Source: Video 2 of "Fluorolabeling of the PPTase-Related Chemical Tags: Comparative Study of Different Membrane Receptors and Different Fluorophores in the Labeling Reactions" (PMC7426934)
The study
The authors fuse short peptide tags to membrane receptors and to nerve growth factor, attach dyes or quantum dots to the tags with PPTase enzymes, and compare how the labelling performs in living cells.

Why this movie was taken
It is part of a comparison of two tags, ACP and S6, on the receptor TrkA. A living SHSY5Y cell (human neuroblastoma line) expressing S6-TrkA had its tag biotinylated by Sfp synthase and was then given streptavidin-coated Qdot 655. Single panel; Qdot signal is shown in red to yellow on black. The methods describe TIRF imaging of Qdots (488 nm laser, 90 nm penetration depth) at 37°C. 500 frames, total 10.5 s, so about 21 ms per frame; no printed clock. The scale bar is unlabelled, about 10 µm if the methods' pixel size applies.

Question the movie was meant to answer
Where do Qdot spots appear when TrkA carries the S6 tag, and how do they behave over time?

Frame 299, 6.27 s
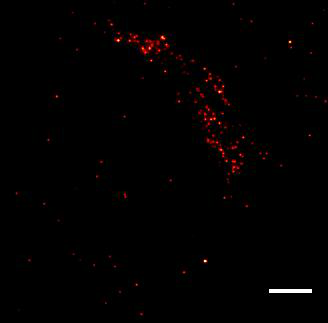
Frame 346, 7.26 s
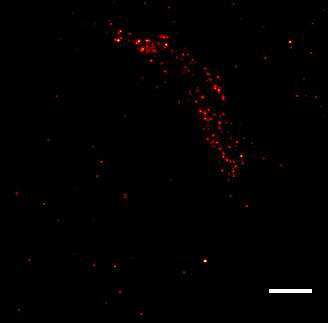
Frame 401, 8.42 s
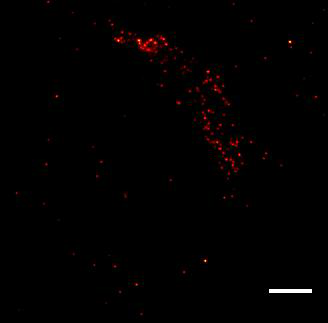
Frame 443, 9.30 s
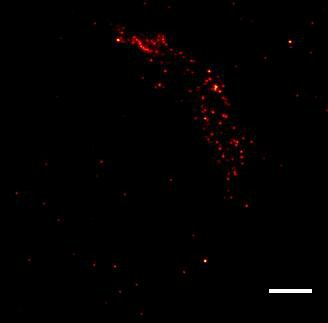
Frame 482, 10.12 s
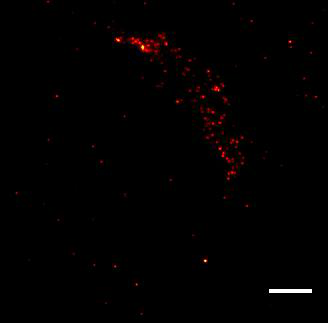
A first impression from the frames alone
TrkA signal concentrates into one patch of the upper arm in the last 4–5 s. Seen: until about 4.8 s the arm shows mostly separate spots. From about 6 s its signal gathers into a crowded patch, ending at 10.5 s as a nearly continuous bright area. Notes measured the patch rising from about a third to nearly half of the arm's signal while the arm total changed little and the rest of the band and glass-bound Qdots dimmed. A real gain against general dimming is unexplained. Inference: receptors may be trapped locally, crosslinked by multivalent streptavidin Qdots, or on a small membrane area settling closer to the glass. The absence of added NGF is not established, so ligand-driven clustering is also possible. Late slight defocus can merge spots but should not raise the patch's share.

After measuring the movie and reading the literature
Small patch gains light; trapping not shown
In one cell, a small patch gained 22-48% more quantum-dot light late in the movie, depending on how the box is drawn, while the image steadily lost focus; nothing measured shows that receptors were trapped there, and the cause of the extra light is untested.

The question was whether labelled TrkA receptors gather into one patch of the upper arm late in the movie. This is one patch, in one of two cells.

The limits come first. Cause cannot be tested here: there is no membrane dye, widefield channel, monovalent probe or NGF control. The chance account is not demonstrated either. No dense window elsewhere changed as much (0 of 68 overlapping windows in Video 1, 0 of 31 in Video 2), but the patch was chosen because it changed.

The light gain is real in the displayed pixels. It is +48% in a tight box and +22 to +47% in the other placements, while the rest of the arm loses 9% and the lower band 23%. It is not a steady gathering. A few spots brighten or appear near frames 275-283; near 337-341 a bright group steps over the box's left edge, which makes up close to half of that rise.

The movie also loses focus: dots on the glass drop to about half their peak height and widen, while Video 1 shows no such steady loss. Blurring early frames and removing a small floor approximates the glass dimming and raises the patch's share with no receptor moving, about a third of the tight-box rise and three quarters of the wide-patch rise. The merging of spots into a bright area is therefore at least partly blur. Blur cannot explain the absolute gain.

Injecting 8-12 dots into early frames gives roughly the late flux and count, so the nearly constant localisation count (10.3 to 11.4) does not refute a gain. Neither injected dots nor uniform brightening fits everything: dots leave too little light between spots, brightening gives too few maxima. Membrane settling toward the glass therefore stays open.

Trapping is not shown. Persistence and step size are the same late as early, and radial steps show no consistent inward bias. Tracking was imperfect in the crowd and missed the edge transfer, so this is weak evidence against.

My reading, at about even odds, is local movement and blinking of dots exaggerated by defocus. The paper passages, its four figures and the legends examined report no such event. The nearest known work is single-particle tracking of Qdot-TrkA in the same cell line, where some resting receptors are slow dimers or oligomers. What is left is one unexplained local fluctuation, of low interest.

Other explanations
1. Membrane area settling toward the glass or focal plane, about 22%. For: no depleted source large enough was found, and the raised between-spot light (median 30 to 65) is better matched by brightening (55) than by 8 added dots (43-49). Against: 1.6x brightening of blurred early frames gives too few maxima (8.2 against 10.9) and too bright a 95th percentile (283 against 242). No membrane dye or widefield channel: cannot be tested here.
2. Local capture or crosslinking by multivalent Qdots, about 15%. For: sustained gain; one bright group moves inward across the left edge. Against: pixel persistence in the patch is the same in the last quarter as the first (lag 50 frames 0.44, 0.45), though it varied to 0.58 and 0.40 in between; one-frame squared steps unchanged (0.49 to 0.51 px2) and no consistent inward radial step. Tracking in a crowd missed the net left-edge transfer that the intensities show, so it is weak evidence.
3. Entirely defocus, display or video compression, about 10%. Against: absolute gain in every box placement.
4. Ligand-driven clustering, about 3%. Cells were starved and no NGF is described for this labelling, but B-27 is in the imaging medium and absence of NGF is not stated.

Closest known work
Nearest: PMC4307343 (passages opened), the same group's review: Qdot-labelled ACP-TrkA tracked by TIRF in SH-SY5Y; about 20% of resting TrkA trajectories are slow dimers/oligomers, increased by NGF. Same receptor, line and label; different tag, and single tracks rather than a micron-scale patch. What is left as new is only one unexplained local light gain in one cell.
PMC5595841 (passages opened): streptavidin Qdots are polyvalent, may crosslink, and blink; B cell receptor mobility.
PMC3934987 (passages opened): streptavidin Qdots crosslink acetylcholine receptors and drive endocytosis; different receptor.
PMC8708879 (passages opened): TIRF tracking of TrkA in human neurons, 10 s videos, mobile and immobile phases; no patch accumulation.

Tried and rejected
Drift, repeated frames, saturation: excluded. Fast core/arm-rest cross-correlation +0.12, so no general exchange; yet the shifted-box test shows real transfer across the left edge at the second rise, which nearest-neighbour tracking missed (+3 net crossings after frame 275, -5 before). Localisation count as refutation: dropped, insensitive to 8 added dots. All-window maxima in the two movies (2.01x V2, 1.92x V1): not used as support, because the V2 maximum is this patch and the V1 maximum includes sparse windows. Early/late map percentiles contaminated by the scale bar, and first glass total likewise: redone.

